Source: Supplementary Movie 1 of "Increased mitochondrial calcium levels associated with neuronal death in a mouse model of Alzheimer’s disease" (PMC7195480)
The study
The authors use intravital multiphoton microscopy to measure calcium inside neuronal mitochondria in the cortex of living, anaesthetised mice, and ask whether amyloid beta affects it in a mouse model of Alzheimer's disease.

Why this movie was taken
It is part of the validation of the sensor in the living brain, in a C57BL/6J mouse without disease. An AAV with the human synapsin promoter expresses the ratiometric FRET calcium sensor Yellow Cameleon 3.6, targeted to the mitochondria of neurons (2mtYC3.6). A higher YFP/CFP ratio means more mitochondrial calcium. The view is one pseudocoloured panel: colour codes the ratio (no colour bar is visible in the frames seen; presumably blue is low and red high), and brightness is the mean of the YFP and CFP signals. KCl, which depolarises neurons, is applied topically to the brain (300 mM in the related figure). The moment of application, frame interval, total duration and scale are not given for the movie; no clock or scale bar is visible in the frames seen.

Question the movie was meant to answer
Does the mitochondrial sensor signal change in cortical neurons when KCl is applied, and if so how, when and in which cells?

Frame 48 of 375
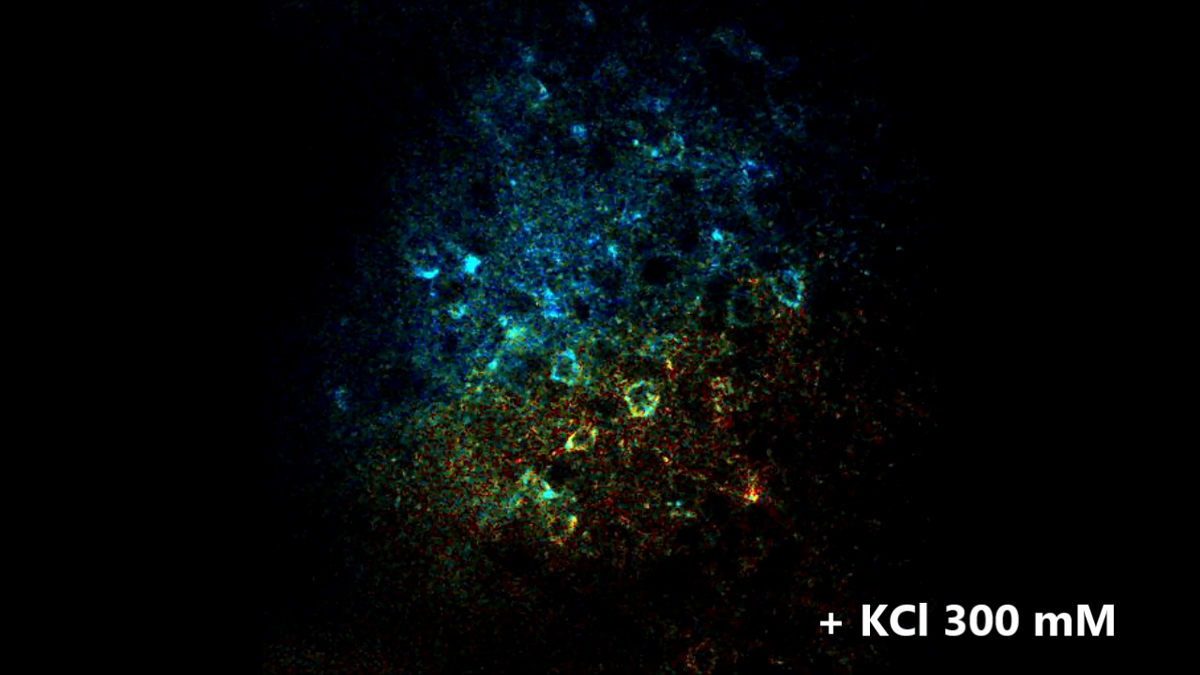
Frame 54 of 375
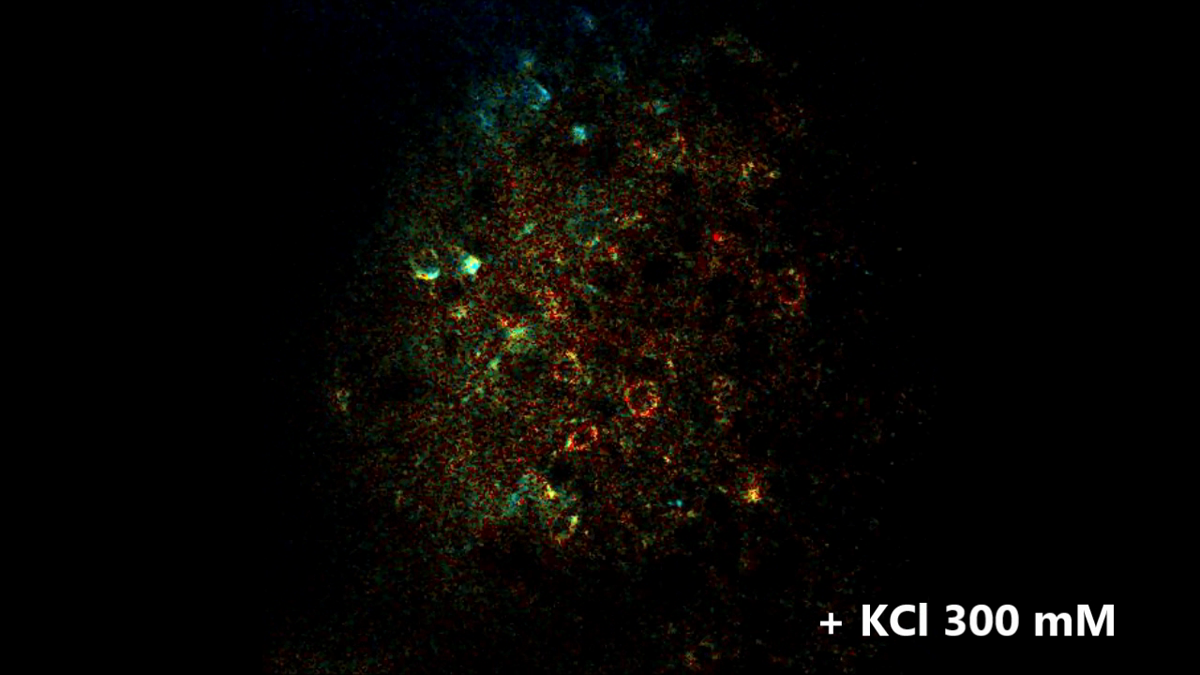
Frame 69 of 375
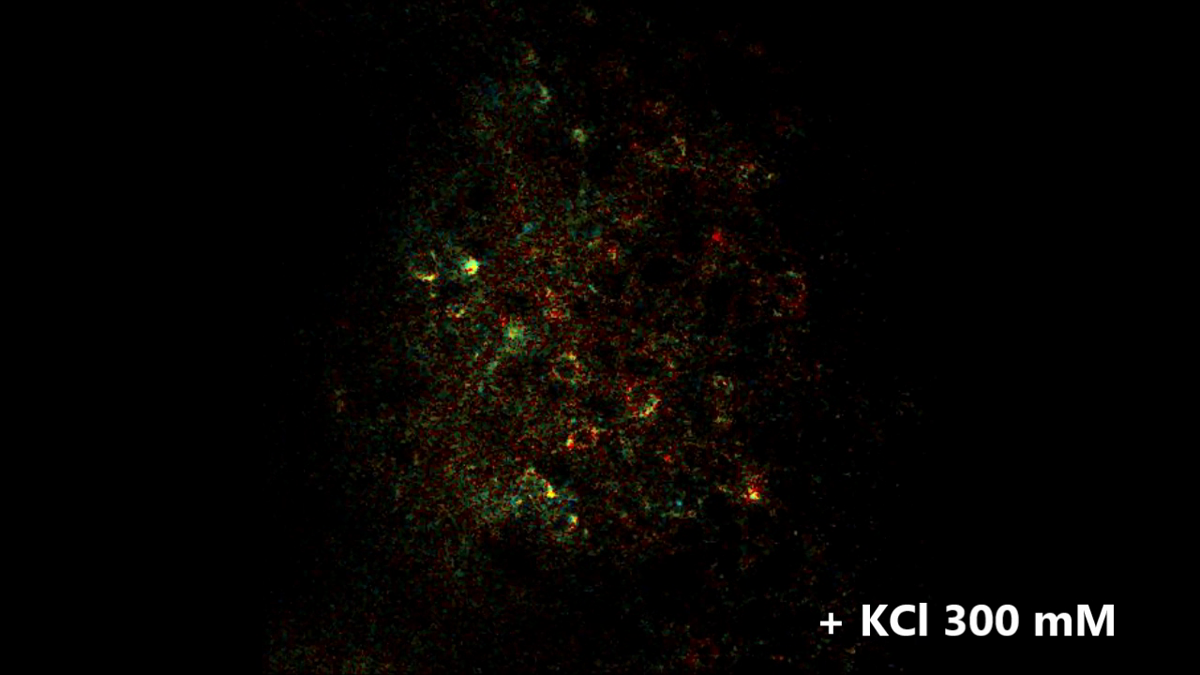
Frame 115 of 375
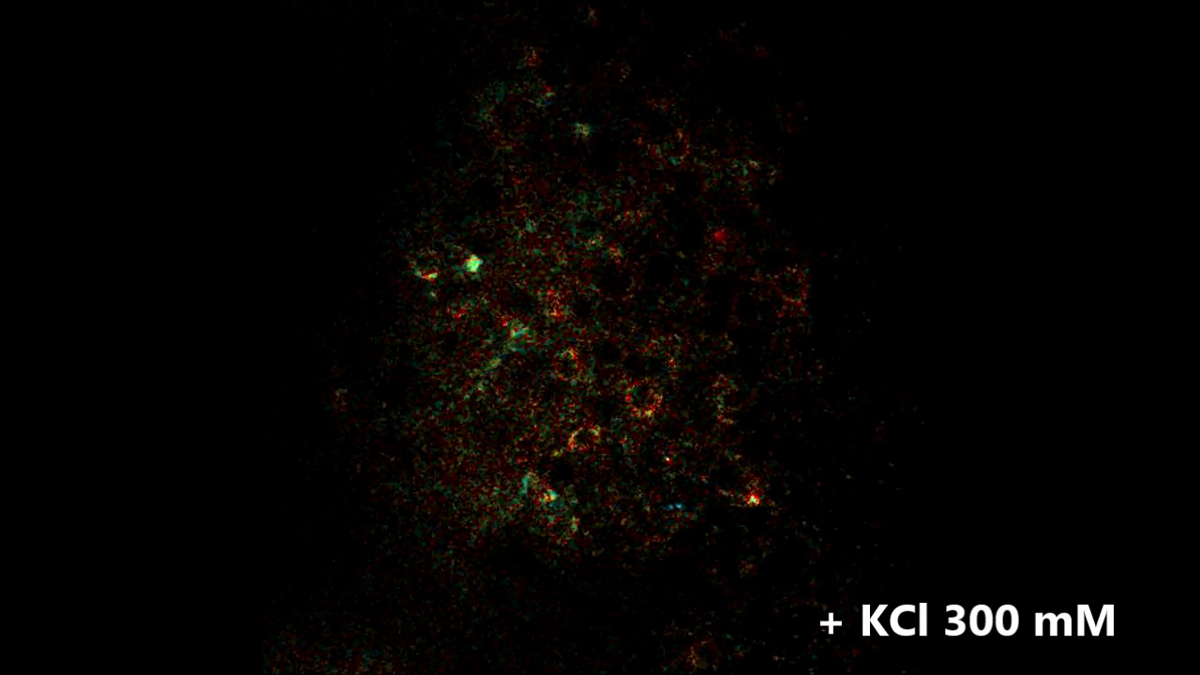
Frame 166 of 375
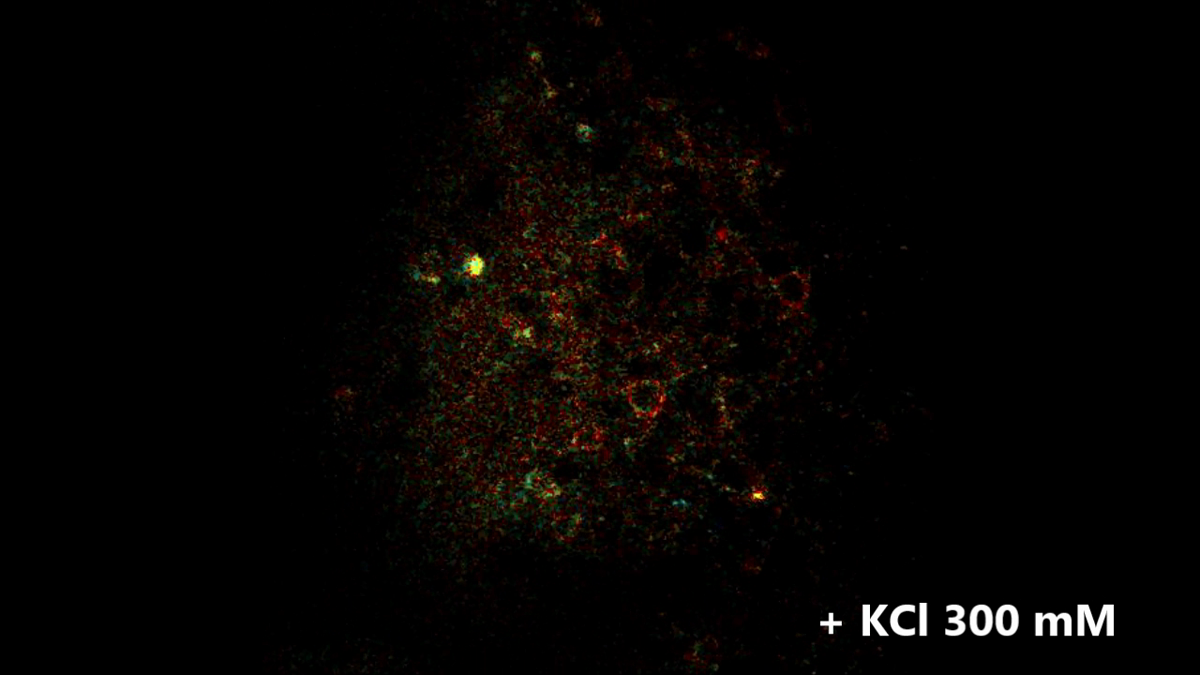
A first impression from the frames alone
Sensor brightness falls with the wave and partly recovers while the ratio stays high. Seen: tissue behind the border dims while tissue ahead does not. Dimming continues to about frame 136, and brightness then climbs to about half of rest by frame 256 with most mitochondria still at a raised ratio. Bleaching alone cannot reverse. Inference: swelling and light scattering, blood volume, or matrix acidification. One caution is that part of the abrupt step may be display, because a low-ratio hue lights two display channels and a high-ratio hue only one. The slow fall and rise at nearly constant hue are not explained that way. The trace may be a second, unplanned readout of tissue state, with kinetics distinct from calcium.

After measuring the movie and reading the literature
Brain sensor glow dims after potassium wave, then recovers
When a potassium-triggered wave crossed one mouse's cortex, the overall glow of the mitochondrial calcium sensor fell to about a third of rest within a minute and, in most of the field, partly came back over the next two minutes, while the calcium ratio stayed high.

What could not be tested comes first: there are no raw channels, no z-stack, no inert fluorophore and no second movie. The dimming is seen; its cause is not.

The observation holds. The movie contains 50 real acquisitions, about 5 s apart by Fig. 1e (inference). Brightness is flat before the wave and falls behind the border: tissue ahead keeps 0.96-1.12 of rest, tissue behind has 0.66-0.84. Over the whole tissue it reaches 0.32 about a minute after the front enters, climbs to 0.55 by about 2.5 min, and ends at 0.47. All 33 bright tiles dim to 0.17-0.43; 27 of 33 then rise more than 1.2-fold, and 6 do not.

Display does not explain the trough. Brightness encodes the mean of both channels, and the bound most favourable to 'no change' leaves 0.52. It does not protect the first step, which could be mostly display and sensor.

Two ordinary causes come next. When calcium binds, the donor dims; with the plotted ratio change this alone could lower the mean to 0.66. All 33 tiles go below that, 28 under the harshest bound. But only 5 of 33 recover above it, so the unrecovered part needs no other explanation. Plane drift is real: whole-field similarity to rest falls from 0.85 to 0.70, with cells lost and gained. It cannot explain the fall, and 22 of 27 tiles that keep their structure still recover, but small axial shifts cannot be excluded. Recovery fades towards the bottom of the field (r = -0.74).

What remains is a transient loss of both colours. Reconstructed acceptor signal, which should rise, drops to 0.55-0.63 and returns to 0.85-0.97 (approximate, ratios read from a figure). Bright cells and neuropil dim by the same fraction. This fits scatter, blood or acid; acid alone should lower the ratio. Blood and scatter would remove blue preferentially and could slightly inflate the ratio.

The paper plots only the ratio; the dimming is visible but unmentioned. The authors told reviewers the video shows cells acting normally, which this complicates without disproving. The nearest paper I opened, PMC8047013, saw a baseline fall after 300 mM KCl waves in widefield single-colour imaging and suggested acidification; swelling, beading and scatter are established (PMC3137632). The addition here is a two-colour, mitochondrial view in one animal: a useful caution, and a new case of a known kind.

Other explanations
FRET alone (0.05): predicts at least 0.66; 33 of 33 tiles are lower, but 5 of 33 are not under the harshest display bound, and 10 of 106 objects stay above 0.66. Display or codec alone (0.03): excluded for the trough by the whole-tissue bound 0.52; not excluded for most of the first step. Laser, detector or bleaching (0.02): tissue ahead of the front keeps full brightness in the same acquisition, and signal rises again; bleaching may add to the late decline 0.55 to 0.47. Plane shift as the main cause (0.1): frame correlation is 0.84-0.85 when brightness has already halved, and 22 of 27 structure-keeping tiles still recover; but correlation cannot detect a small axial shift and there is no z-stack, so a contribution to recovery remains likely. Blood absorption as the dominant factor (within the best account, untested): haemoglobin absorbs the 380-480 band more than 500-540 (established knowledge), so it would slightly inflate the ratio; hue is reddest (0.42) around the trough, which calcium alone could also give. Acid quenching alone: should dim YFP more than CFP and lower the ratio (established knowledge), so it cannot be the whole account, but may add. Dilution or refractive change in the KCl drop: not expected to follow the front; not tested.

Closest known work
Nearest opened: PMC8047013, topical 300 mM KCl in mouse cortex, a spreading wave, and an apparent fall of G-CaMP7 baseline afterwards that the authors say possibly reflects acidification. Same: trigger, wave, dimming after it. Different: that dimming is described for transcranial widefield imaging of a single-colour cytosolic sensor, where lower calcium cannot be separated from lower brightness. Left as new: two-photon, mitochondrial, two-colour, with brightness falling and partly returning while the ratio stays high. PMC3137632 (opened at passages): depolarization-induced swelling, reversible beading, beading scatters light; cites Zhou et al. 2010 on transient swelling, acidification and mitochondrial depolarization in neurons during spreading depression (title only, not opened). PMC9084224 (opened): haemodynamic absorption affects donor and acceptor with separate constants in fibre FRET recordings. PMC12119086 (opened): haemodynamic occlusion in two-photon cortex, about 1% in the response quoted, far smaller than here. PMC6594042 (keyword search, no match; abstract): CSD with swelling and multiphasic flow. Ten searches of open papers found no report of this trace for a mitochondrial FRET sensor; weak evidence of absence.

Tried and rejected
A saturated bright cell near y 260, x 470 seemed not to dim (peak stays 225-252), which would have argued against tissue optics; its area above 120 shrinks from 422 to 151 px and regrows to about 340, so it dims too. A search for unchanged objects found none at the trough, though 10 of 106 stay above 0.66; several bright late spots are tracking jumps or new cells in plane. Dark-hole area as a vessel measure rose from 0.04-0.06 to 0.18 but depends on a relative threshold in a noisier image, so it is not used; vessel size is therefore unmeasured. First regional traces included black borders and missed the right of the field; redone.

